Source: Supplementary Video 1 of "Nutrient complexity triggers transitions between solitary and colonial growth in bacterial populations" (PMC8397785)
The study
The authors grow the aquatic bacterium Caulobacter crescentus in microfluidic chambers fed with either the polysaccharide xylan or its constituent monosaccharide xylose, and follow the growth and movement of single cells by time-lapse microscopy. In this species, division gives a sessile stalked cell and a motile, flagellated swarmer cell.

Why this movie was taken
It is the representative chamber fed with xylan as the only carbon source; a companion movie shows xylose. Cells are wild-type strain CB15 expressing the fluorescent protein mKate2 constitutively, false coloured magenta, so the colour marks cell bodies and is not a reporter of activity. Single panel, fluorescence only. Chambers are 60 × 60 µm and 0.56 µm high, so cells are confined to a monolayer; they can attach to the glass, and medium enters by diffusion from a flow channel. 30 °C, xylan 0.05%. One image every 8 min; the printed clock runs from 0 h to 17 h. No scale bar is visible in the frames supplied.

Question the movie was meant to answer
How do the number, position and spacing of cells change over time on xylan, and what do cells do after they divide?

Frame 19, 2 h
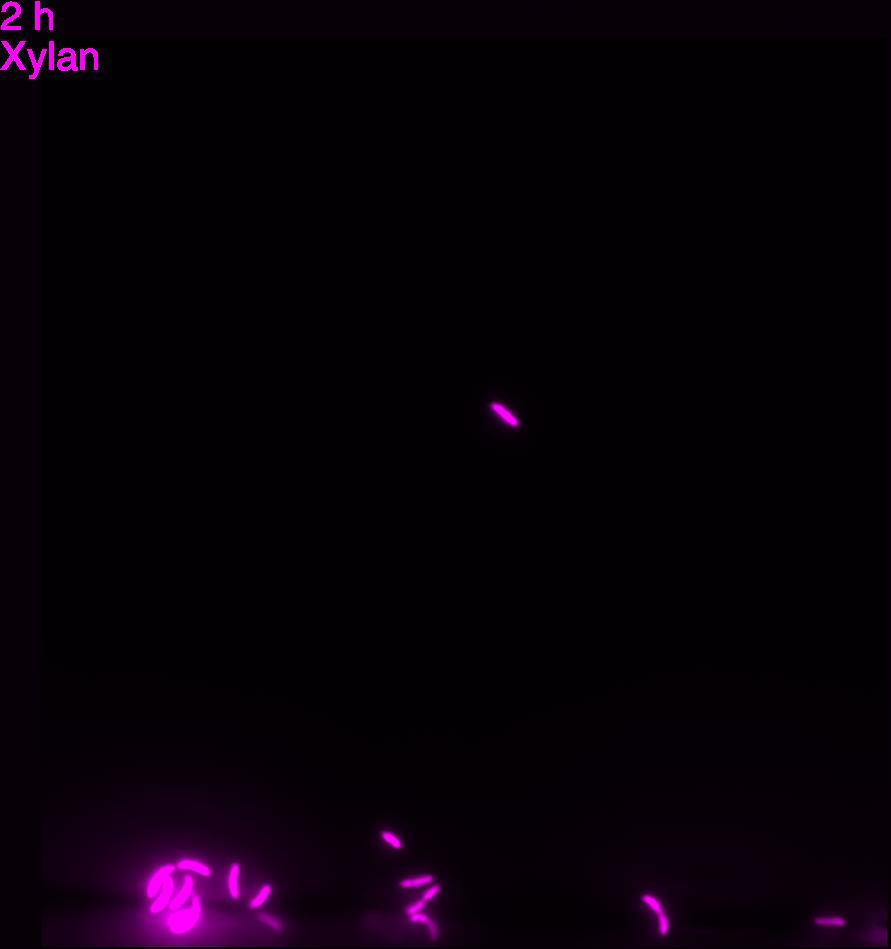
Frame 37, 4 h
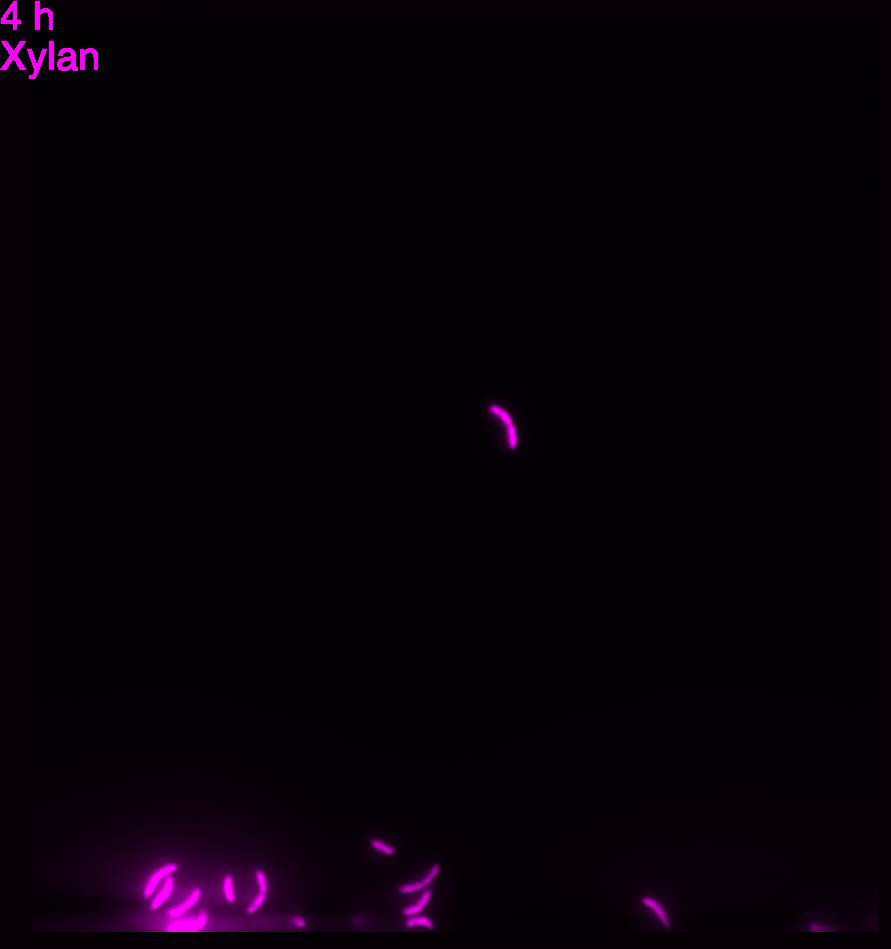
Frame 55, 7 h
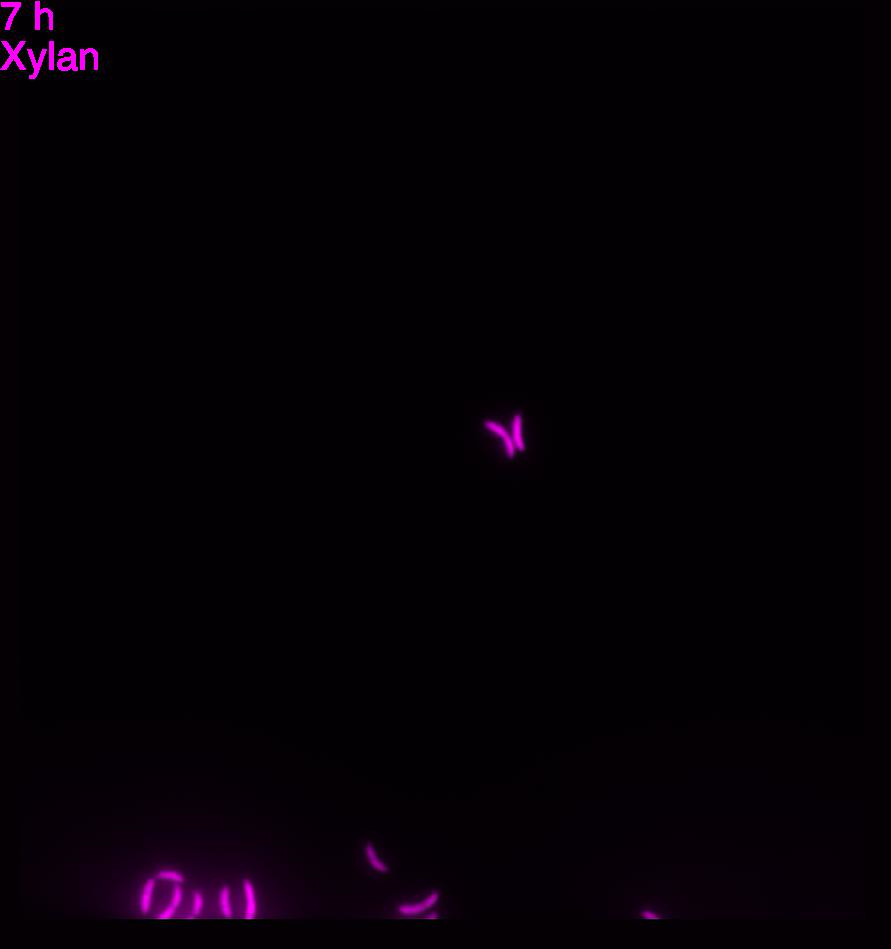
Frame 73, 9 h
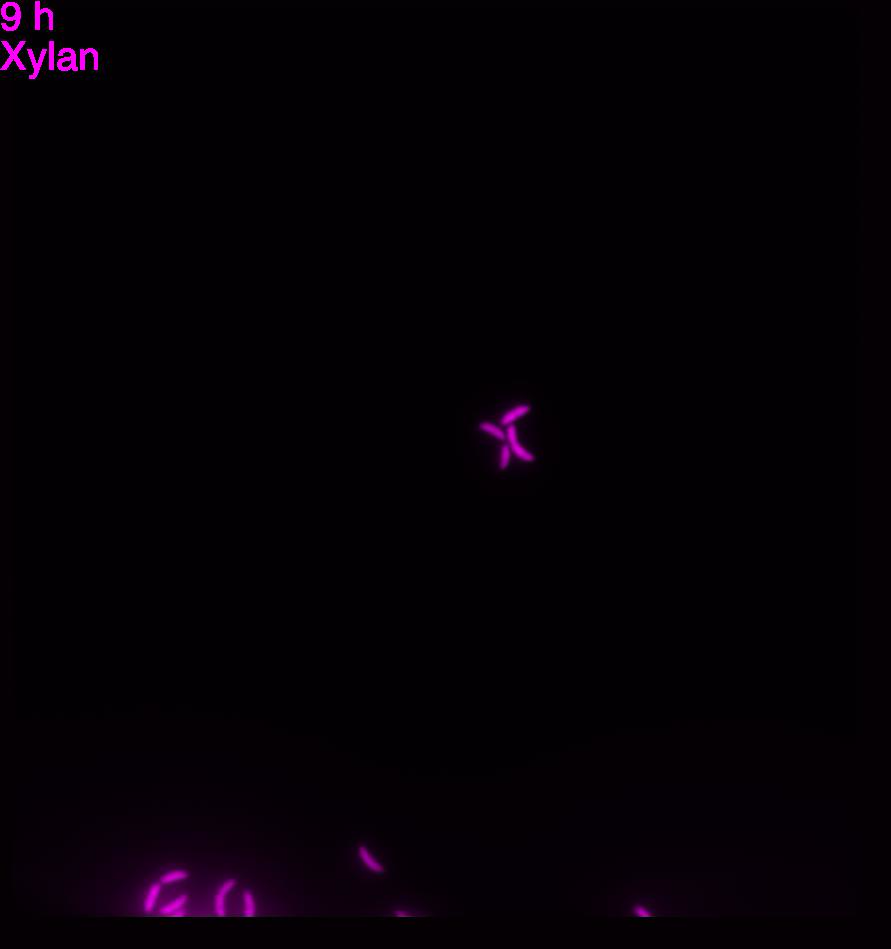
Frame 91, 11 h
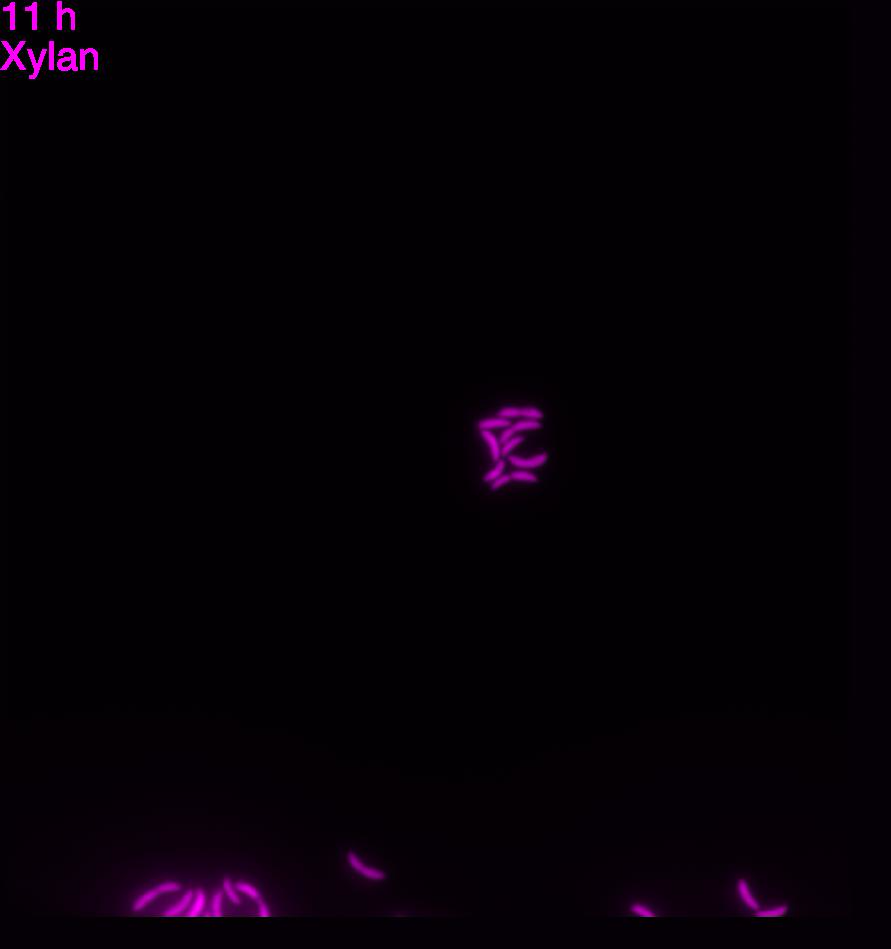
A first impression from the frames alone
The first daughter re-docks at its sibling's anchored old pole, leaves, then a cell rejoins at the other end. Seen: from 0 to 4 h one end of the founder stays fixed while the other extends and bends, so the fixed end is probably the holdfast pole. In frame 40 the two daughters touch at the new division site. In frames 44-47 the second cell instead touches the sibling's fixed, far end. In frame 51 the cells are about one cell length apart, and by frame 55 a cell lies against the first once more. Inference: the newborn did not merely fail to leave. It may have swum or crawled to the mother's holdfast, used that pole as a docking site, left, and come back. If so, the group that became the microcolony began by reunion as well as by retained division. A different swarmer arriving would look the same, because identity is lost between images.

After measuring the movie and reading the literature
Newborn bacterium leaves its sibling, returns and settles
In one xylan chamber a newborn Caulobacter cell very likely moved to its sibling's anchored end, let go, drifted about 3 µm away and came back to settle, and one lineage in a second xylan chamber probably did something similar, while most other newborns that moved off were lost from view.

What cannot be tested comes first. Images are 8 min apart, all cells are one colour, and holdfast, pili and flagellum are invisible, so identity, motor and docking preference stay inferred.

The founder grows with one end fixed and divides by frame 40. Eight minutes later the smaller daughter has one end against the sibling's fixed, old pole. It stays until frame 47, lies across that pole in frames 48-50, stands a body length away in frame 51, and by frame 52 lies along the sibling's opposite half. The reader is right, with two corrections: old-pole contact begins at frame 41 and the return is at frame 52.

Is it the same cell? Probably. Neighbours and the sibling's fixed pole barely move. The mover's fitted length is 14.9 then 15.1 px across the first jump. Across the second it is 20.0 then 22.4 px, a larger step than growth predicts, but fitted signal is level and window signal is conserved at both jumps, while a real departure at frame 62 registers. Strangers are rare here. The mover divides later than the stayer, as a swarmer should.

One further lineage looks similar. In Video 3 a purple founder divides at frame 28 and a cell of mostly rising size touches and leaves for 17 frames, then settles nearby. The counts limit the claim: the main founder's next daughter left for good, and by eye 5 of 6 Video 3 newborns that moved off did not settle back. So return is 2 of 8 movers, and others simply stay put. Another Video 3 event speaks against assuming kinship: a cell joins the cyan founder while it is still undivided, plausibly from the light-blue lineage, and is then coloured cyan.

On xylose, three isolated founders in one chamber shed 29 cells and none returned to the founder's window. A packed pair there was not scored, so I do not claim that xylan causes the difference.

The paper attributes colonies to swarmers 'not dispersing after division' and not to secondary aggregation. Its Fig. 2 lineage trees cannot show these sequences.

The nearest known work shows newborns walking on Tad pili, one past its mother (PMC6581867); another shows cells sticking to shed holdfast (PMC5362036). What remains new is one long old-pole visit, departure and return at the start of a colony. Sibling reunion is likely in this case. Holdfast docking, from one dwell by one cell that then settled elsewhere, is not shown.

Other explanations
1) A stranger swaps in as the sibling leaves. For: in Video 3 an undivided founder (area 365, 377, 373 at frames 59-61) gains a cell of area 219 at frame 61, plausibly the green cell that left the light-blue lineage at frames 56-59. Against here: needs a swap within one frame with matched size and signal in a nearly empty chamber. About 6% at frame 41, about 12% at 51-52.
2) Passive hinge, swing or elastic tether rather than swimming or crawling. It would explain the short range. Against: change of ends and sides with a one-body-length gap. About 12%; it is a rival for the motor, not for identity.
3) The stalked cell pivoted about its holdfast and the daughter took its place. The docked cell's near end lies within a few pixels of the old pole, so this is possible. Against: lengths (upper 18.1, lower 14.9 px before; docked 15.1, staying 17.1 px after) and order of next divisions. About 7%.
4) Drift or spliced frame: excluded by registration and stationary neighbours, <1%.
5) Random contact in a 0.56 µm slab instead of docking at a preferred pole: not excluded; no pole statistic is possible from one event.

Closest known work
PMC6581867 (opened by passages), nearest: newborn swarmers stay on the surface by Tad pili and walk for 20-30 min after division; one delta-hfsK newborn moves against flow past its mother. Same: a newborn moving beside and past its mother. Left as new: without a change of strain, under diffusive feeding on xylan, one newborn dwelling at the sibling's old pole for about 80 min, leaving, returning and becoming a founder of the colony.
PMC5362036 (opened by passages): hfs mutants can adhere to holdfast shed by anchor mutants; makes docking on another cell's holdfast plausible, different setting.
PMC9568603 (opened by passages): newborn stay-or-swim fate depends on flagellum and pili; no return in the passages read.
PMC9851616 (abstract only): eDNA stops newborns joining a biofilm.
PMC5856753 (abstract only): polar adhesion rearranges daughters in E. coli and Pseudomonas.
Holdfast rosettes: textbook knowledge, not checked.

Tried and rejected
Drift or frame splice: rejected. Watershed and mixture splitting of touching cells gave unstable sizes, so two-rod fits and window totals were used. First stranger count was swamped by the printed label and repeated with it masked. I first took the Video 3 cyan newcomer as a sibling repeat; the founder had not divided, so it counts against. Video 3 movers that were lost: pink (about frames 39 and 52), light blue (41 and 56), pale green (40, with one ambiguous contact at frame 42); retained at the division site: pale green 54, orange 44 and 45. These counts are by eye from montages and are not blind. The xylose windows (about 170-260 px) would miss wandering beyond them; its packed top-left pair, where cells seem to stay at times, was not scored. Video 4 not scored.

